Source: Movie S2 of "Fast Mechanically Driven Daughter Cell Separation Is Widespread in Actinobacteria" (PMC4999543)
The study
The authors use video microscopy and scanning electron microscopy to compare how daughter cells come apart at the end of division in bacteria of different phyla, shapes and sizes.

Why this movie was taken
It covers Streptomyces venezuelae, an actinobacterium with a complex life cycle: multigenomic hyphae in vegetative growth, and a later stage in which hyphae septate into spores. Spores were loaded into a microfluidic chamber. Fresh medium was supplied for the first 6 h to induce germination and hyphal growth; then spent medium from an already sporulated culture was applied to induce sporulation. The image is phase contrast, single panel, with no fluorescent marker; cells appear dark on grey. The large dark blocks with bright edges are not identified in the paper. One frame every 5 min; the printed clock runs from 0 to 1305 min. The time of the medium switch is not marked in the first and last frames. Scale bar 2 µm.

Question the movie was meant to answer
How do the cells change in shape and arrangement over time in the two media, and if neighbouring cells separate, when, how quickly and with what geometry?

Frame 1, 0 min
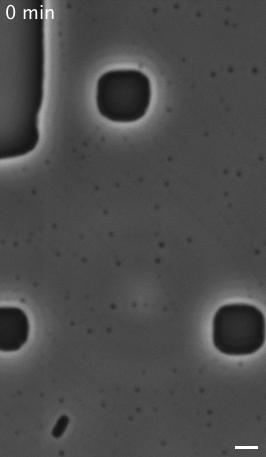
Streptomyces venezuelae alternates between two growth plans. From other work, a spore rehydrates, loosens its thick coat and sends out one or two germ tubes, which extend at their tips where DivIVA directs new wall synthesis. Occasional cross-walls leave long compartments holding many chromosomes, and the cells stay joined as a branching mycelium. When sporulation begins, ladders of FtsZ rings build closely spaced septa in a hypha, chromosomes are partitioned, and the compartments round up, thicken their walls and come apart as spores. Here the fresh medium should drive the first programme, and the spent medium, depleted and carrying products of a sporulated culture, the second. The test is whether neighbours then part gradually, as wall is remodelled, or abruptly, as a stressed outer layer breaks.

At the start, one short rod, about 2 µm long and just under 1 µm wide, lies alone between blocks that are probably chamber supports. It is most likely the founding spore, though two still-joined spores cannot be excluded at this length. It has no germ tube or branch, so outgrowth has not visibly begun. It is already phase-dark; dormant Streptomyces spores are usually phase-bright, so it may have started to take up water, but one frame cannot establish that.

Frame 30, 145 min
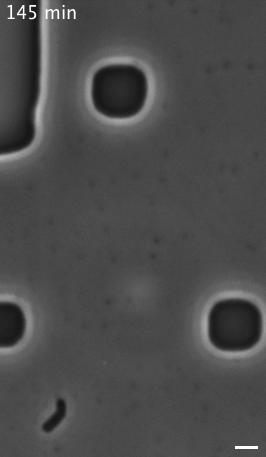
The spore is germinating: after a long lag it has begun to build a germ tube from one end, so the fresh medium has started the vegetative programme. For roughly the first 95 min the rod stays straight and lengthens only slightly, which fits rehydration, coat loosening and restart of metabolism, although phase contrast cannot separate swelling from early wall growth. By 120 min its upper end is bent, and by 145 min a stub of about 1 µm projects at an angle from a body still close to its original size. The whole cell is now about 3.5 µm long.

That one-sided extension points to a newly established growth zone. From other work, DivIVA gathers at such a site and recruits wall synthesis there, probably what is happening here. The kink probably marks where the tube left the old spore wall; if the founder was two joined spores, a pre-existing junction could contribute. No branch, cross-wall or separation is visible, and the other end shows no obvious outgrowth.

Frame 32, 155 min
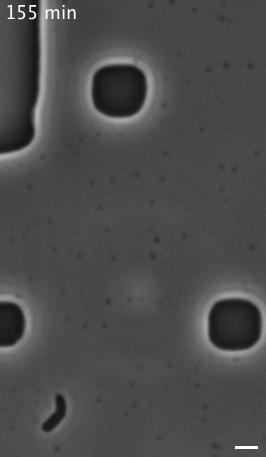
The germ tube keeps extending from the same end. Its free tip advances by about 0.4 µm in 10 min, roughly 2 µm per hour, while the opposite end of the spore stays in place and the cell keeps about the same width. The step is small, but the advance continues in the same direction through the interval.

The corner where the tube left the spore body is a crude landmark. The body below it keeps its length while the tube above it grows, which supports the earlier reading that a single polar growth zone is active. One corner cannot show where along the young tube new wall goes in. The tube also leans slightly further from the body's axis as it lengthens, but the corner itself remains. Probably wall insertion at the tip is slightly uneven, or the tube is being steered by contact with the chamber surface. There is still no second germ tube, branch or visible cross-wall.

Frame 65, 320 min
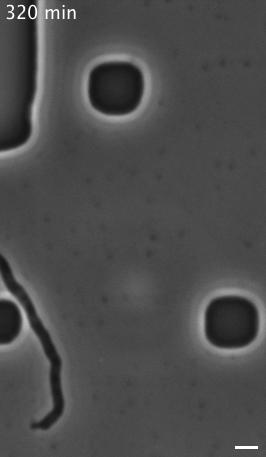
The germ tube has become a fast-growing vegetative hypha, lengthening from about 4 µm to at least 18 µm before its tip leaves view. Tip advance accelerates from about 2 µm per hour to about 7 by 265-290 min, and faster still afterwards. Probably the growing cytoplasm behind the tip supplies ever more wall precursors to it.

The hypha now carries its own landmark: a bend formed near 240 min stays put relative to the spore while all the new length appears beyond it. That strongly supports tip extension, which the previous note could not establish. As the tip meets the chamber block, the segment beyond the bend swings away and straightens, and growth continues past the obstacle, so contact steers the hypha without stopping it.

By 320 min a narrow stub projects from the opposite end of the spore, probably a second germ tube and thus a second growth pole. No cross-wall is resolvable and no cells separate, as expected while fresh medium is still flowing.

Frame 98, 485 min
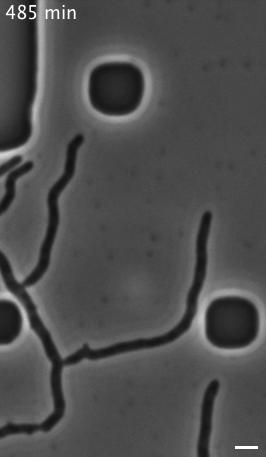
The hypha is becoming a branching mycelium: its older wall starts new growth poles, which multiply the number of extending tips. A lateral branch first breaks the outer side of the old bend at about 355-360 min, and a second nub appears farther along the hypha by 390 min. From other work, new DivIVA foci can split off existing tip foci and later mark branch sites (PMC3297577); DivIVA also favours strongly curved membrane. The bend fits that, as does a fresh bud at 485 min on the outer side of a kink in the first branch.

That branch accelerates from about 7 to 14 µm per hour, turning beside a chamber block, while the older wall between branch points keeps its length. The spore's other outgrowth has extended out of view, confirming a second germ tube. Hyphae entering from outside may belong to the same mycelium.

If clock zero marks the start of fresh medium, spent medium arrived near 360 min, so the first branch site was already being set up. Growth has not slowed since, so any sporulation response lags. No septa or separation are resolvable.

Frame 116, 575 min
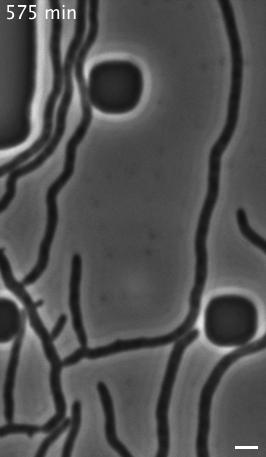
The mycelium is still growing vegetatively, adding growth poles while its established tips run at a steady rate. The first branch advances at about 13 µm per hour until it nears the edge of view around 560 min. Its earlier acceleration has levelled off, probably because the tip's wall-building machinery or its precursor supply is saturated.

New poles perform unequally. The bud on that branch starts at 3-4 µm per hour, reaches about 5-7, and is 8 µm long by 575 min. Of two buds appearing on the older hypha around 515-530 min, one reaches about 2 µm while the other remains a short stub. Probably young poles differ in DivIVA content or compete for supply.

Tips are deflected by chamber blocks and by one another: a hypha entering from below turns alongside the first branch, with no fusion visible. If the switch came near 360 min, more than three hours of spent medium have not stopped growth. No septa or separation are resolvable.

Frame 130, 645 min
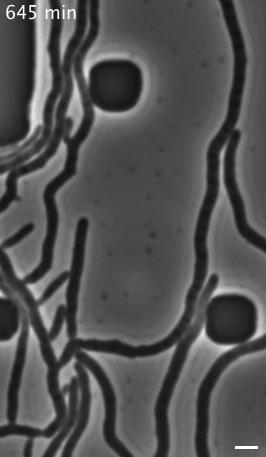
The mycelium's established tips are now slowing, the first sign that vegetative growth is winding down. The bud in open space on the first branch falls from about 4 to 1 µm per hour, and the tip entering from the far side from roughly 9 to 3, mostly after 600-610 min. Contact could explain a hypha from below stalling against the first branch, but not the unobstructed tip. Probably the nutrient-depleted spent medium is limiting wall synthesis; from other work, Streptomyces hyphae arrest tip extension in an orderly way before sporulation septation, and this arrest needs WhiA (PMC3781837).

The first branch is probably already septating. Faint dark bands about 1.1-1.3 µm apart, close to spore length, come to hold fixed positions along it from about 600 to 645 min, while its neighbours show no steady spacing. Phase contrast cannot prove that the bands mark septa. Near its base the branch also starts to fold at one notched joint, slightly by 625-635 min and clearly by 645, probably the first partial opening between compartments, although pushing by neighbours could help.

The shutdown is uneven: the bud that had remained a stub extends to about 3 µm, mainly at 3-4 µm per hour after 610 min, so its pole was delayed rather than defective, and a few new buds still appear. No cells part completely.

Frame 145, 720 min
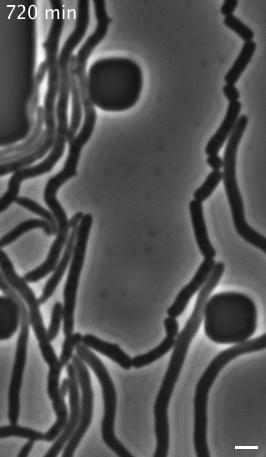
The first branch now snaps into a zigzag almost all at once. It is still nearly smooth at 715 min; by 720 about ten joints have opened along it, each on one side while the compartments stay joined end to end. Only a few joints go earlier. The fold near the base deepens over tens of minutes, a second basal joint sharpens by about 655-660 min, and one far up the branch opens between 695 and 700. At 720 min the segments are straight-sided and roughly 1-6 µm long.

The bands about 1.1 µm apart keep their places through 660-715 min, so probably septa were already complete and the longer segments hold unopened ones. Most joints opening within 5 min, without gradual constriction, favour mechanical failure: turgor pushing on the new end walls probably tears the outer wall on one side, leaving the other as a hinge. The study's companion high-speed movie shows one joint of this species swinging within 10 ms. Enzymes may weaken the wall first, as the slower basal joints suggest.

The burst could arise because one failure loads the next joint, or because an osmotic change strikes septa that are all ready. Neighbouring hyphae remain smooth, and a few young tips still extend, one at about 4 µm per hour, so the response is asynchronous.

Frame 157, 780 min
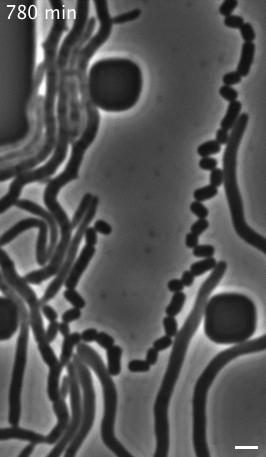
The sporulating branch is breaking into spore-sized compartments, which supports the idea that the longer segments hid unopened septa. They split repeatedly into pieces mostly 1-2 µm long, while a few of about 2.5-3 µm may still hold closed joints. Each joint typically swings within one 5 min step and then largely holds its angle. Neighbours stay attached at one edge, which fits local failure of the shared outer wall. Ends round after opening, probably as turgor bulges the freed septal wall.

Joints open in no simple order along a hypha. The first branch's own straight side branch, whose tip had nearly stopped about 100 min earlier, now follows: its end compartment swings by roughly 90° between 745 and 750 min, its base gives way between 755 and 765, and more joints open by 780. Crack timing probably depends on local wall weakness.

The hinge that formed first, near 640 min, holds for more than two hours and then parts completely between 770 and 775 min, as adjacent compartments swing, probably pulling on it. Meanwhile other hyphae stay smooth, and a new side branch reaches about 2.5 µm, so vegetative growth persists beside sporulation.

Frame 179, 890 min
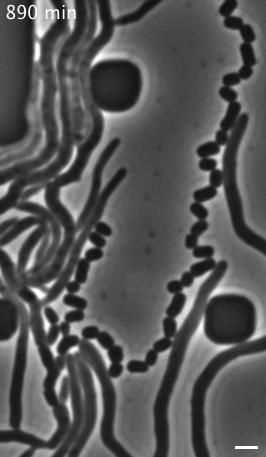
The sporulating hyphae are finishing fragmentation, because compartments that were still joined now split. A roughly 3.5 µm piece in the chain near the branch's base gives way between 795 and 800 min, one far up the branch between 800 and 805, and another at the free lower end between 830 and 835. The new pieces are mostly 1-1.5 µm long, which confirms that longer segments held closed septa. Elsewhere most joints barely move, so each opening probably releases its stored stress at once. Near the base, two hinged compartments swing flank to flank by 800 min and stay together, so the remaining wall bridge probably allows wide rotation.

Vegetative growth continues alongside. Two neighbouring young tips both advance at about 3 µm per hour, but one slows after 835 and nearly stops by 870 while the other continues. Sharing medium, they probably differ in supply or polar machinery. The long smooth hyphae beside the first branch have stationary tips but no visible breaks, so growth arrest alone does not bring separation.

In the founding hypha, one short segment turns sharply darker by 855 min between paler neighbours. Probably cross-walls let adjoining compartments take different fates, though overlapping hyphae complicate this.

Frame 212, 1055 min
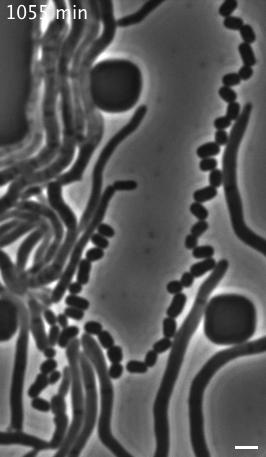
The late-growing hyphae are now joining the sporulation programme. The young tip that had stalled around 870 min stays still until 1025, then by 1030 its terminal compartment, about 2 µm long, has swung sharply sideways. Its early arrest is therefore better read as earlier entry into sporulation than as a weak tip; septa were probably built unseen during the pause of about two and a half hours. Its neighbour slows from about 3.5 µm per hour to a stop near 1000, still unbroken.

Breakage also spreads through an older hypha near the base, which buckles into a zigzag between 895 and 900 min and splits again near 960 and 985. A long piece in the first branch divides between 930 and 935, while most earlier joints hold.

One long smooth hypha does the opposite: after about three hours without measurable advance, its tip starts to extend again near 965 min and reaches roughly 0.7 µm per hour. Its growth pole was paused, not lost.

The darkened segment of the founding hypha and others near it turn pale by about 1020 min. Probably these compartments are losing cytoplasm or lysing, with cross-walls limiting the spread, although focus may contribute where hyphae overlap.

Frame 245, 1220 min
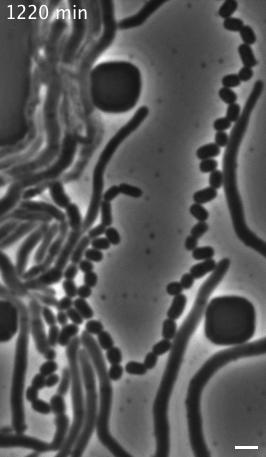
Sporulation now overtakes most of the late hypha whose end compartment had swung by 1030 min. It holds until 1085, then bends several micrometres below its tip by 1090 and opens again nearer the tip by 1100. Its middle breaks by about 1165, and its base buckles into short compartments between 1165 and 1180. Unlike the first branch, this hypha breaks roughly from tip to base, though not strictly, perhaps reflecting septum age or constraint from crowded neighbours. The swinging basal pieces also displace compartments of the adjacent chain, so stored wall stress becomes movement.

Older chains still yield unopened joints: one long piece splits by 1130, another near the base by about 1095. Most compartments remain linked. The neighbour that stopped near 1000 is unbroken after more than 3.5 hours, so the lag from arrest to breakage is not fixed.

The smooth hypha that had resumed growth adds about 2 µm beyond its old tip. The new wall is only about 0.6 µm wide, against about 1 µm for the shaft, so the restarted pole probably builds a thinner tube.

Paling spreads among older hyphae. Beside a chamber block some fade and shrivel between about 1145 and 1220 min, which fits lysis and loss of turgor better than a focus change.

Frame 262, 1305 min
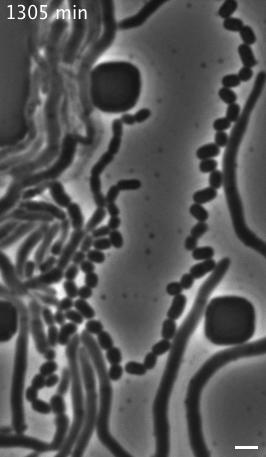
The last late-growing hypha beside the sporulating cluster now enters fragmentation, roughly four hours after its tip stopped near 1000 min. By 1235 its end has swung sharply aside as two short compartments, and the shaft below has changed direction. Its middle kinks progressively by 1290, then a joint near its base folds sharply by 1305. This repeats its neighbour's tip-to-base order, which supports a role for crowding: the free end can swing early, while the base is held by packed hyphae. The younger wall at the tip may also fail more easily. The long delay probably covers septation and wall weakening, neither of which is visible here.

In the neighbouring chain, a compartment of about 2 µm splits by 1235, again exposing a hidden septum. The first branch's hinges hold, so most compartments end the movie linked and phase-dark, without visible spore maturation. One smooth hypha beside it still advances at about 0.5 µm per hour, so entry into sporulation remains asynchronous.

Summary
*Streptomyces venezuelae* grows by inserting wall at hyphal tips, then converts hyphae into rows of compartments that separate. The founding spore sent out a germ tube between about 95 and 145 min. The tube became a fast-growing hypha, and a second outgrowth appeared at the opposite end by 320 min. New poles broke out along older wall from about 360 min, building a branching mycelium with tips reaching about 13-14 µm per hour. If clock zero marks the start of fresh medium, spent medium arrived near 360 min, but tips slowed only around 600-645 min.

As tips slowed, bands about 1.1 µm apart became fixed along the first branch, probably septa. Its first joint began to fold by 635-645 min. About ten joints then opened between 715 and 720 min, and by 890 min the branch was mostly pieces of 1-2 µm. Probably turgor tore the shared outer wall. Two late-growing hyphae followed, breaking from about 1030 and 1225 min. Several hyphae remained smooth at 1305 min.

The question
The movie answers this partly, and clearly for geometry. In fresh medium (0-320 min) cells elongated without visible separation. Under presumed spent medium they first branched, then fragmented from about 640 min until the end, asynchronously between hyphae. Most joints swung open within one 5 min step and then held their angle, with neighbours hinged at one edge; two early joints near the base opened over tens of minutes. The frames at 715 and 720 min show the change from nearly smooth hypha to zigzag chain, and those at 890 and 1305 min the persistent links. This favours mechanical fracture over gradual remodelling. This movie cannot time the fracture, but the companion high-speed movie shows one *S. venezuelae* joint swinging within 10 ms. Neither excludes prior enzymatic weakening.

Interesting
1. One smooth hypha touching the fragmented branch stopped for about three hours, then regrew from near 965 min at about 0.7 µm per hour, with new wall about 0.6 µm wide. Its older shaft had widened from about 0.87 to 1.04 µm. Tip arrest is thus reversible and does not commit a hypha to sporulate. I am sure of the regrowth; focus may contribute to the widening. Test with an FtsZ reporter, a membrane dye and fluorescent D-amino acids.

2. Timing varied. Most of the first branch's joints opened within one 5 min step, whereas the two late hyphae broke about two and a half and nearly four hours after their tips stopped, roughly from tip to base. One failure may load the next joint, or septa may ripen together; crowding could slow the rest. I am sure of the burst, less of the order in two hyphae. Test by imaging septation in isolated and crowded hyphae, with osmotic shocks.

3. Older segments turn pale, and some hyphae beside a chamber block shrivel between about 1145 and 1220 min, perhaps because compartments lyse and cross-walls confine the loss. I am fairly sure of the collapse, less of the paling, given overlap and focus. Test with propidium iodide and a cytoplasmic fluorescent protein.

